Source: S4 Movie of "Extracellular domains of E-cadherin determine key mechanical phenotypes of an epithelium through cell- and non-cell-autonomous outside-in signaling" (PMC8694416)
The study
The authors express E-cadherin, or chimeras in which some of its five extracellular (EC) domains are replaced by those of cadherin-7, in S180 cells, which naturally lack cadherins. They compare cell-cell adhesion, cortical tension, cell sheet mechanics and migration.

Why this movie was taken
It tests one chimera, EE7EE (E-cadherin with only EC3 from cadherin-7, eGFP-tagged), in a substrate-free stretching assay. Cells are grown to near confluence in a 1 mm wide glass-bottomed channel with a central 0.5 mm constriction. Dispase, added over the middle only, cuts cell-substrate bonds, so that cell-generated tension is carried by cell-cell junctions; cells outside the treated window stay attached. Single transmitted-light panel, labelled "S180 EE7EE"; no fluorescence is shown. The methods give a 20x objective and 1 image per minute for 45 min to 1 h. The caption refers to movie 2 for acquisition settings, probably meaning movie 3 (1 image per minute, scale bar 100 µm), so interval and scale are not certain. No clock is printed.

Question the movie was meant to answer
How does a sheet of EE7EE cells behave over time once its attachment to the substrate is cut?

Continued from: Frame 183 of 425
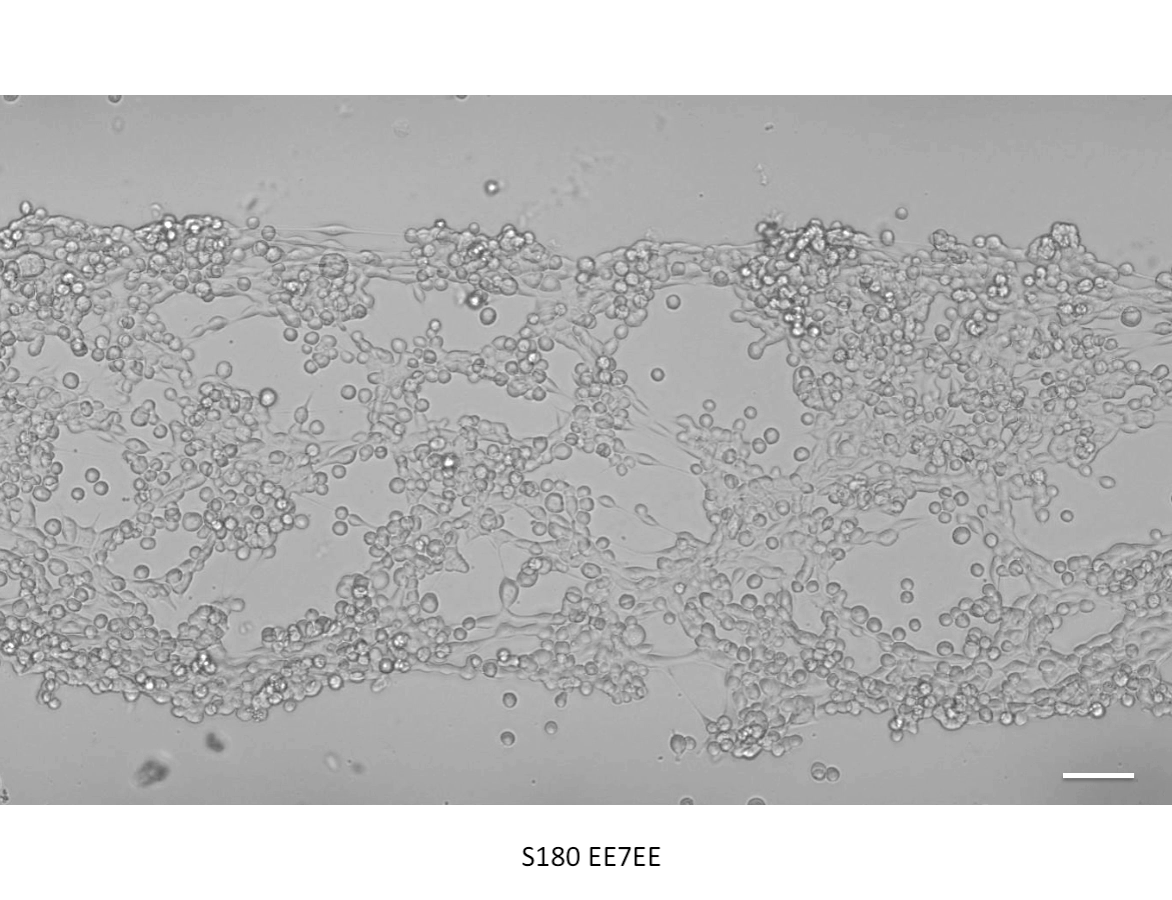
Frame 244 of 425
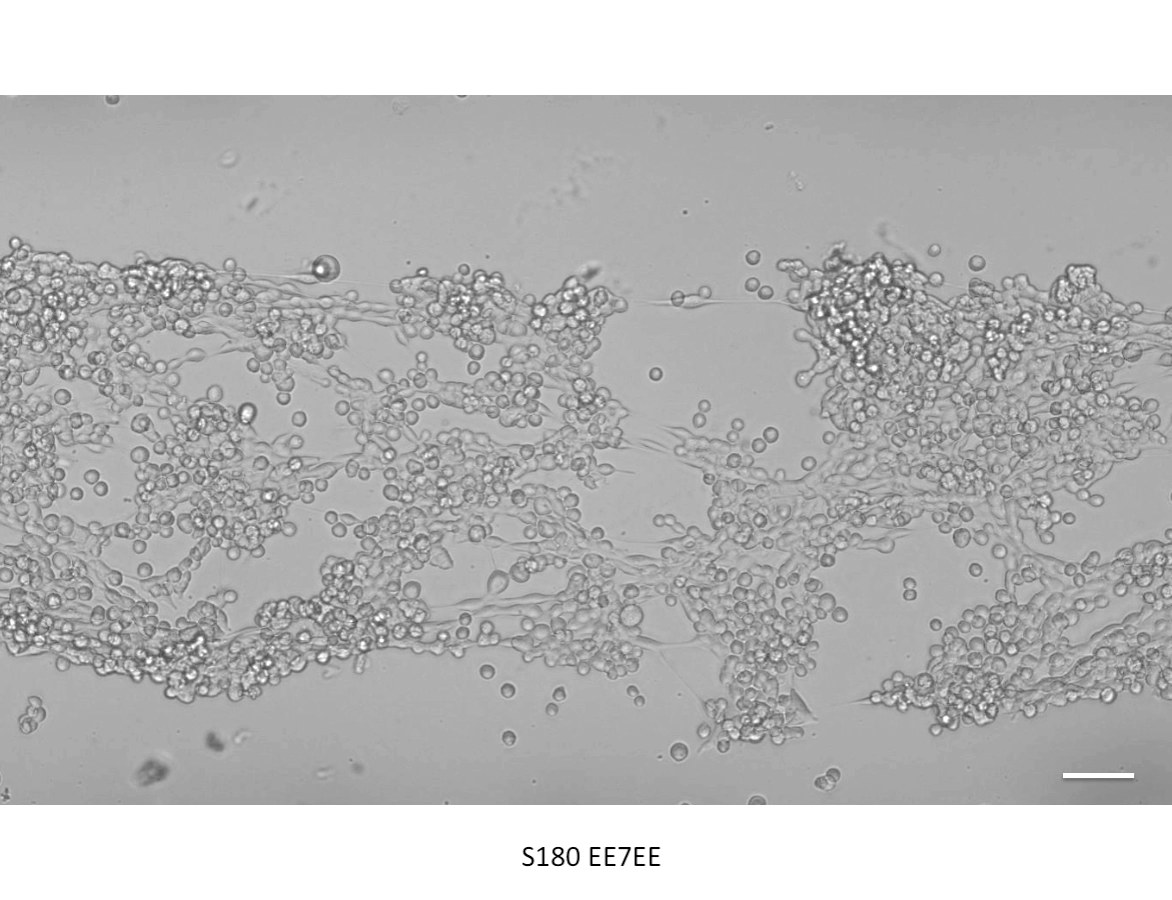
The network now tears under its own tension. The lower border gives way first: the rim beneath the large lower hole parts beside the lagging clump, its freed end gathers into a tapered knob, and only a fine fibre spans the break. Later the cord roofing the wide upper gap fails. The cells on either side bunch into knobs that draw from about 180 to roughly 230 µm apart, if the bar is 100 µm, still linked by a thin thread carrying a few cells. This separation along the channel supports lengthwise tension in these cords.

Actomyosin load was probably concentrated on bands only a few cells wide. EE7EE contacts are one candidate weak point, but whether junctions parted, thin processes snapped or residual matrix gave way cannot be seen. Cells within the knobs stay together, so adhesion is not lost everywhere. The slender bridge below the upper gap has frayed to a few strands, and the remaining central connections now span the widening break. The upper border elsewhere keeps drawing in, by about 50 µm along much of its length.

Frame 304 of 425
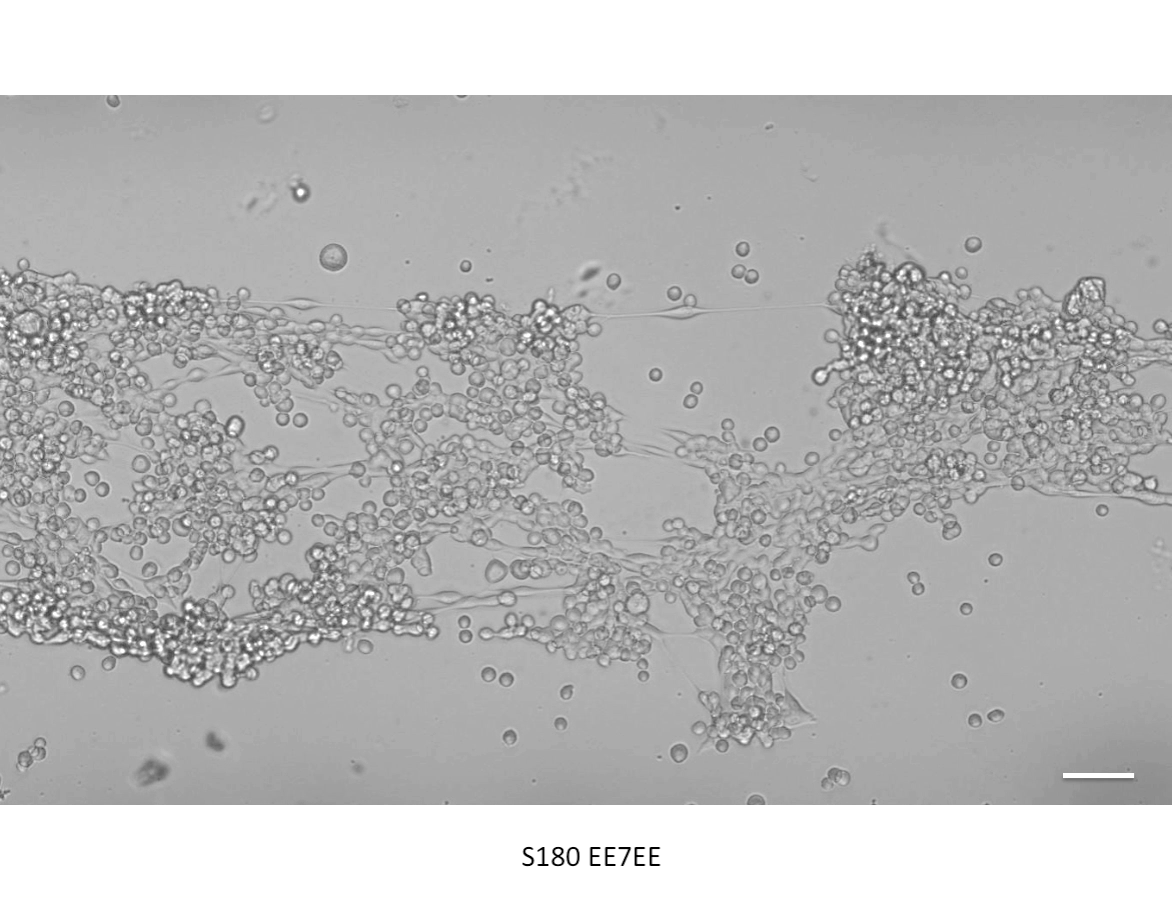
The sheet is now failing at its borders, and the freed parts recoil lengthwise. The torn lower band, with its tapered knob, slides along the channel away from the break and leaves the field, more than 400 µm if the bar is 100 µm. It starts slowly, runs fastest midway, then slows, and the fine fibre to the lagging clump is lost early. Its cells stay packed as they go, so their contacts, plausibly EE7EE junctions, hold within the clump. This is probably stored tension plus actomyosin contraction pulling toward still-attached cells outside.

The spindle cells joining it to the layer above swing along with it, leaving that layer a smooth, cord-like margin. Late on, the opposite arm of the lower border also snaps, at the thin chain that joined it to the clump across the notch from the lagging one. A gap of about 75 µm opens with two round cells left in it, and a spindle-cell strand above remains to share the load.

The upper break widens to roughly 330 µm, yet its thread straightens and holds. The lagging clump barely moves, suggesting residual anchorage.

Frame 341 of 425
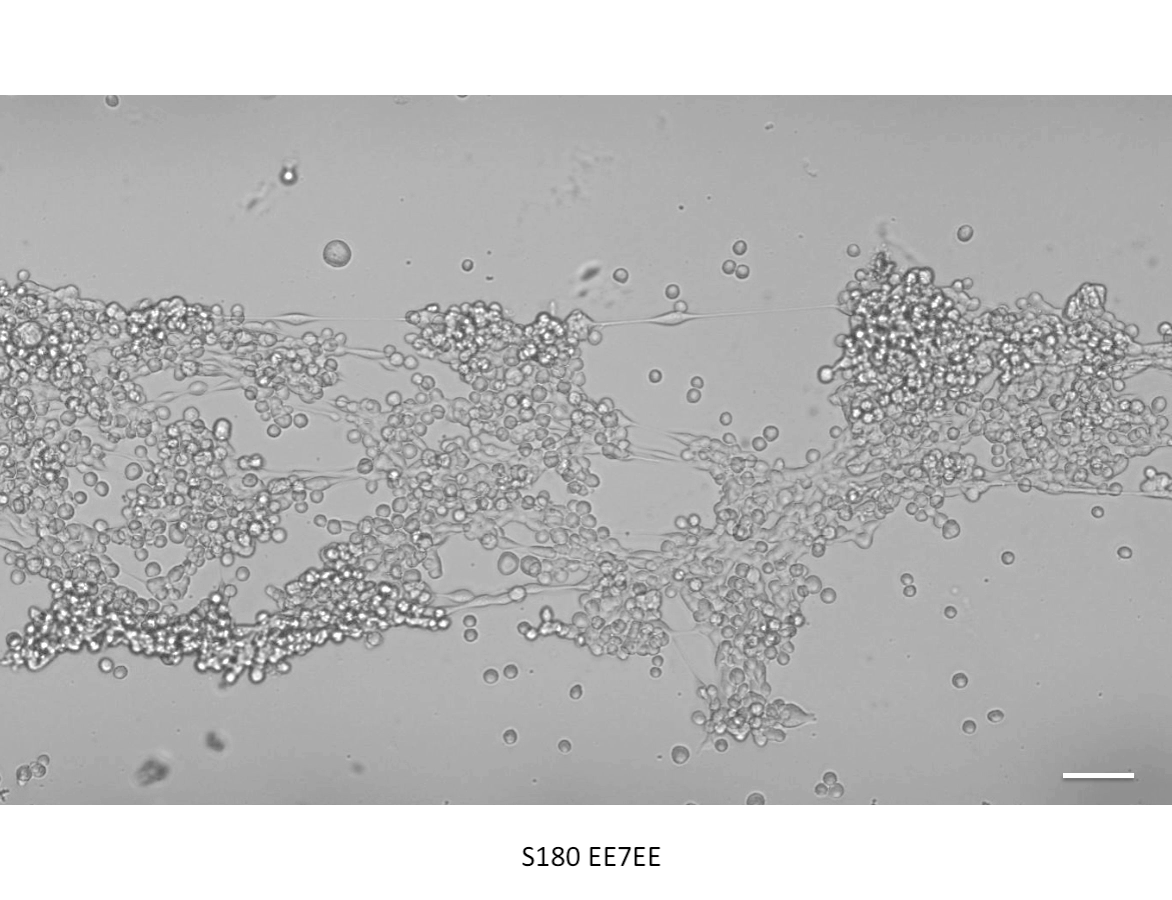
The lower border now seems to lose its anchor at its other end. The dense band that ran out of the field toward still-attached cells gives way partway through this interval, at or just beyond the field edge. Its tapered end comes into view, peels away from the layer above and draws back toward the centre, although a few trailing cells still reach the field edge, so some link outside may remain. The band's middle shifts about 40 µm and its inner tip slightly less, if the bar is 100 µm, so the band shortens a little as it moves. Its cells stay packed, so their contacts, plausibly EE7EE junctions, again outlast the connection to the outside anchor. They also look rounder and more refractile, probably from contraction, though lifting off the glass could look similar.

The stump of the snapped chain recoils by about 50 µm in all into the clump it hangs from, more than half of it before the band moves, which fits tension in that chain. The spindle-cell strand still links band and clump, and the upper thread holds across a nearly constant gap. The interior network deforms little, so failure remains concentrated at the borders.

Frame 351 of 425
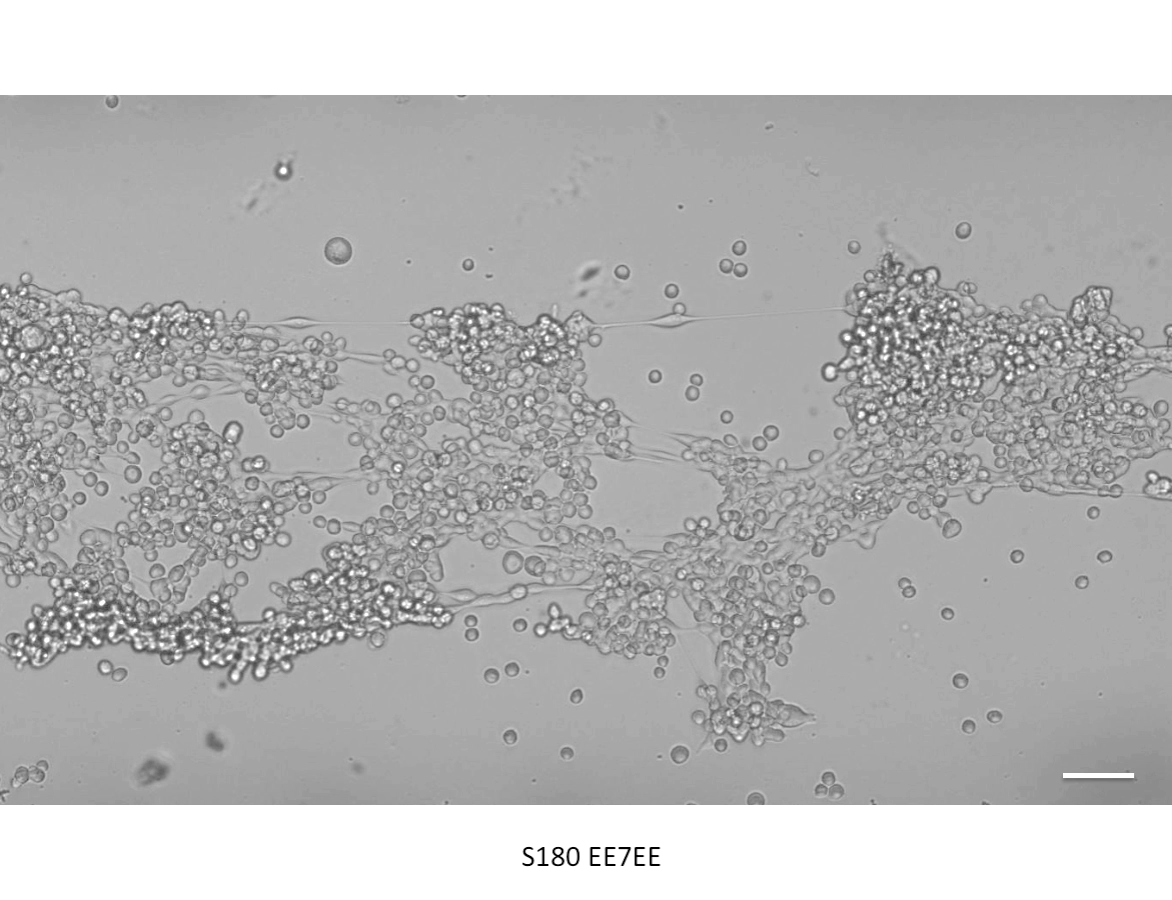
The network is now mostly settling after the lower band drew back from its outer end, with load passing to the interior. The band shifts only a few micrometres and stays packed, so its fast recoil is largely spent. Loose cells have drifted, by up to about 30 µm if the bar is 100 µm, so this is not simply a held image.

The interior cell clump above the band moves about 15 µm toward the centre of the field, while the cells on its outer side move less, so the bare space between them widens slightly. It probably follows the pull of its inner spindle-cell bridge now that outward support from the band is reduced. The snapped stump draws about 15 µm further into the clump it hangs from, leaving one round cell behind, a sign of weak local attachment.

The upper-right knob edges outward by roughly 7 µm, yet the thread across that break and the spindle-cell strand below still hold. No new connection visibly fails.

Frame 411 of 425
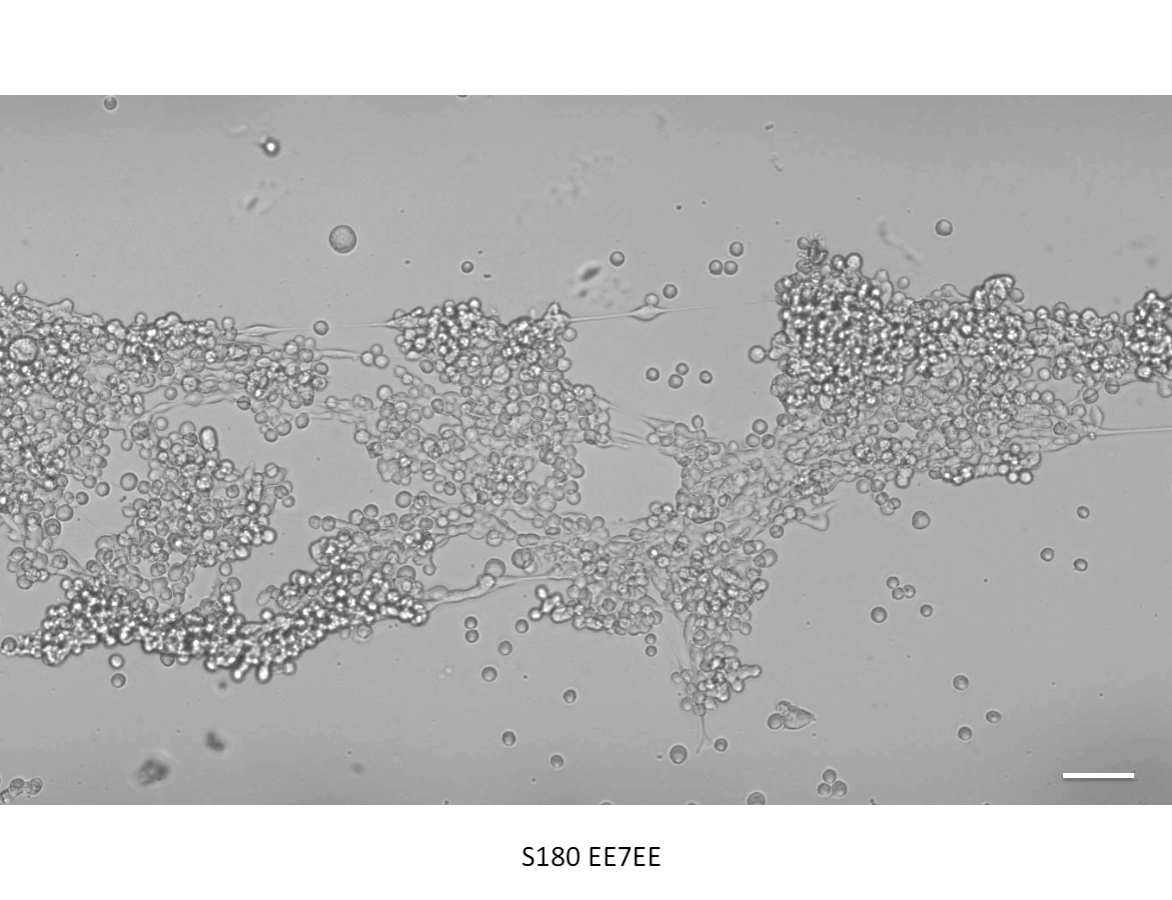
The right-hand mass now gives way along its outer side and is drawn back into the network. The thin spindle-cell cord along its lower margin parts early and shortens into a row of rounded cells. The mass then creeps about 100 µm toward the centre, if the bar is 100 µm, reversing its slight outward move. Cells from outside the field follow along the upper band and one taut fibre still runs outward, so anchorage is yielding rather than wholly lost. The upper break narrows to about 285 µm.

The lagging clump's tip also pulls free and moves inward, abandoning a spread cell with a companion that stays put. That cell's substrate anchorage probably exceeded its cell-cell adhesion. In the interior, the spindle-cell bridge between the left clump and central mass is lost, and the clump draws away and rounds up.

Dense groups stay packed throughout. EE7EE contacts thus plausibly hold where cells have many neighbours, while slender links fail.

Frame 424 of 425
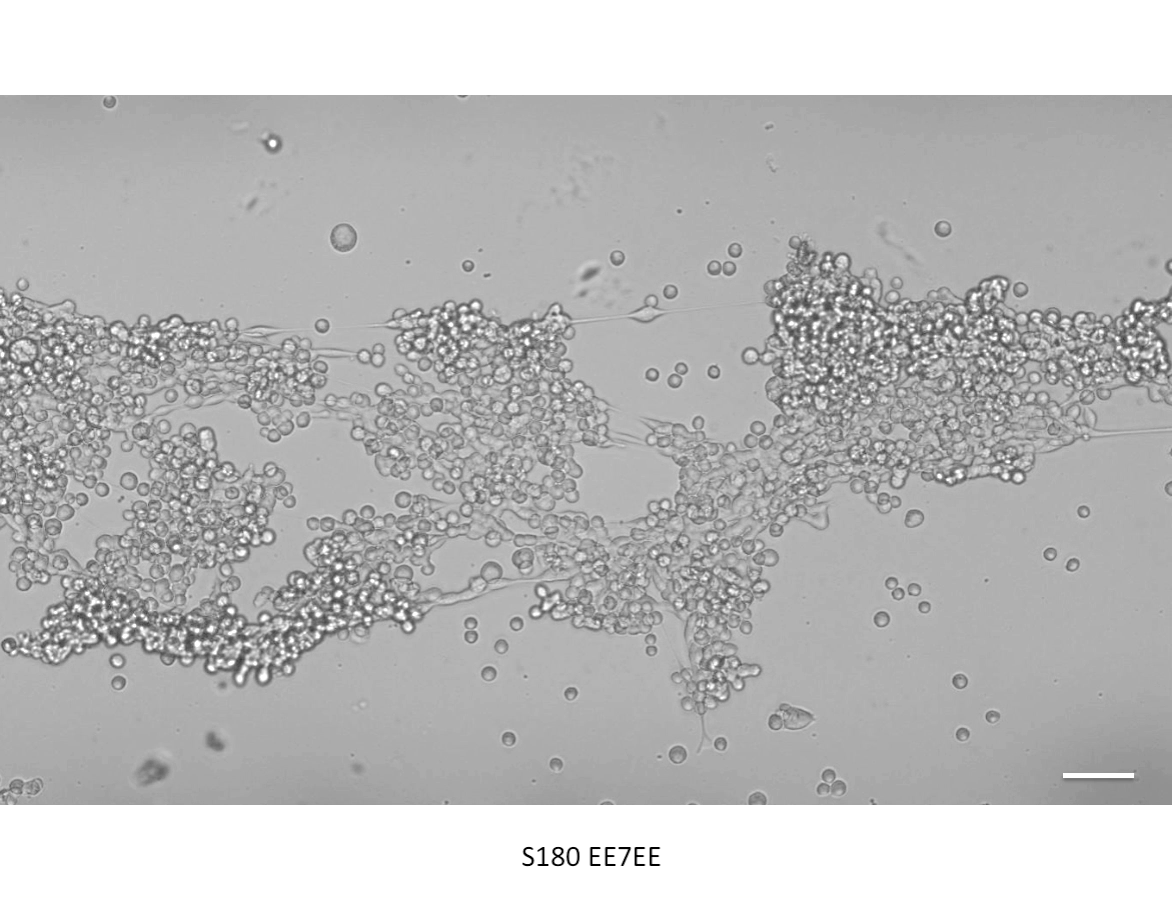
The right-hand mass is still being drawn toward the centre, but only by another 10 µm or so, if the bar is 100 µm, in one small step. Cells following it along the upper band and the tip tethered by the taut outward fibre shift the same way by nearly the same amount. The whole mass thus travels together, and remaining anchorage outside is yielding to the network's pull, probably actomyosin-driven, rather than stopping it. The upper thread stays straight as its gap shortens by about 10–15 µm, suggesting that it remains taut or contracts.

The other clumps and slender links barely change, and the abandoned spread cell and its companion stay put, consistent with retained substrate attachment. Loose cells shift slightly, so some time has passed.

At the end of the recording, the released EE7EE layer is neither an intact sheet nor fully dispersed cells: cohesive clumps remain joined by a few strands. Its contacts transmit force but did not preserve sheet continuity. Whether EC3 replacement causes this requires comparison with the other constructs.

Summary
EE7EE junctions and substrate anchorage share the sheet's contractile load until dispase cuts the anchorage. No clock is shown. The picture steps about every 12 frames, giving about 35 distinct images, or about 35 min at the uncertain 1 image per minute. The first step also changes focus, so more time may have passed there.

Through frame 63, the layer stays nearly continuous while small slits open. From frames 75 to 88, gaps open throughout as cells shorten and round up. By frames 102–123, both long borders retract, a thin cell bridge across the central patch parts, and cells gather into bands and chains around holes, so contacts transmit at least some pull. By frame 183, the network is much narrower. The lower border band is torn by frame 207 and the upper one by frame 231. Through frame 341, freed ends recoil and one border draws back from its outside anchor. By frame 411, the mass on the other side is drawn inward. Frame 424 shows dense clumps joined by slender links. Actomyosin probably drives the shortening, but neither it nor the junctions were imaged.

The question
Once released, the EE7EE layer loosens, perforates, retracts across its width and then tears into cohesive clumps joined by strands. It neither remains an intact sheet nor disperses entirely into single cells. Perforation shows at frames 75–102, collective retraction at 102–183, and tearing and recoil at 207–411; frame 424 shows the outcome. The movie answers how this sheet behaves clearly, but explains it only partly. Release was uneven, some gaps arose as single cells rounded up, and junction rupture was not resolved.

In the same paper's companion movies, the wild-type E-cadherin sheet (S3) and the X-dimer mutant K14E (S6) narrow into one continuous band of aligned cells without such holes or tears, while 77EEE (S3) holds for a time and then snaps right across. This makes the EE7EE layer look less cohesive than wild type, but the wild-type movie starts with a sheet already narrowed and this one starts with many round cells. With one field per construct, the weakness cannot be attributed to EC3 replacement alone, and exact timing remains uncertain.

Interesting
1. A thread carrying few cells spans the upper break from frames 231 to 424, as the break widens from about 180 to about 360 µm and then narrows to about 280 µm (if the bar is 100 µm), while thicker bands fail. It could be stretched cell processes or residual matrix. Its persistence is clear; its composition is unknown. Label membrane, F-actin and fibronectin, then cut it with a laser and measure recoil.

2. Scattered holes precede collective retraction, and the first tears in both border bands cut the narrow strip beside a large hole. Early holes may set where load concentrates and bands later break. The order is clear; the causal link is moderately likely. Map hole positions against tears, vary seeding density, and compare cut-rim recoil with and without myosin inhibition.

3. Some cells separate from the sheet: round singles remain outside the clumps, and a spread cell with a companion stays on the glass by frame 411. Low EE7EE levels, poor viability or uneven dispase action could explain this. The separation is clear; its cause is uncertain. Track eGFP level, a viability dye and adhesion markers in each cell.

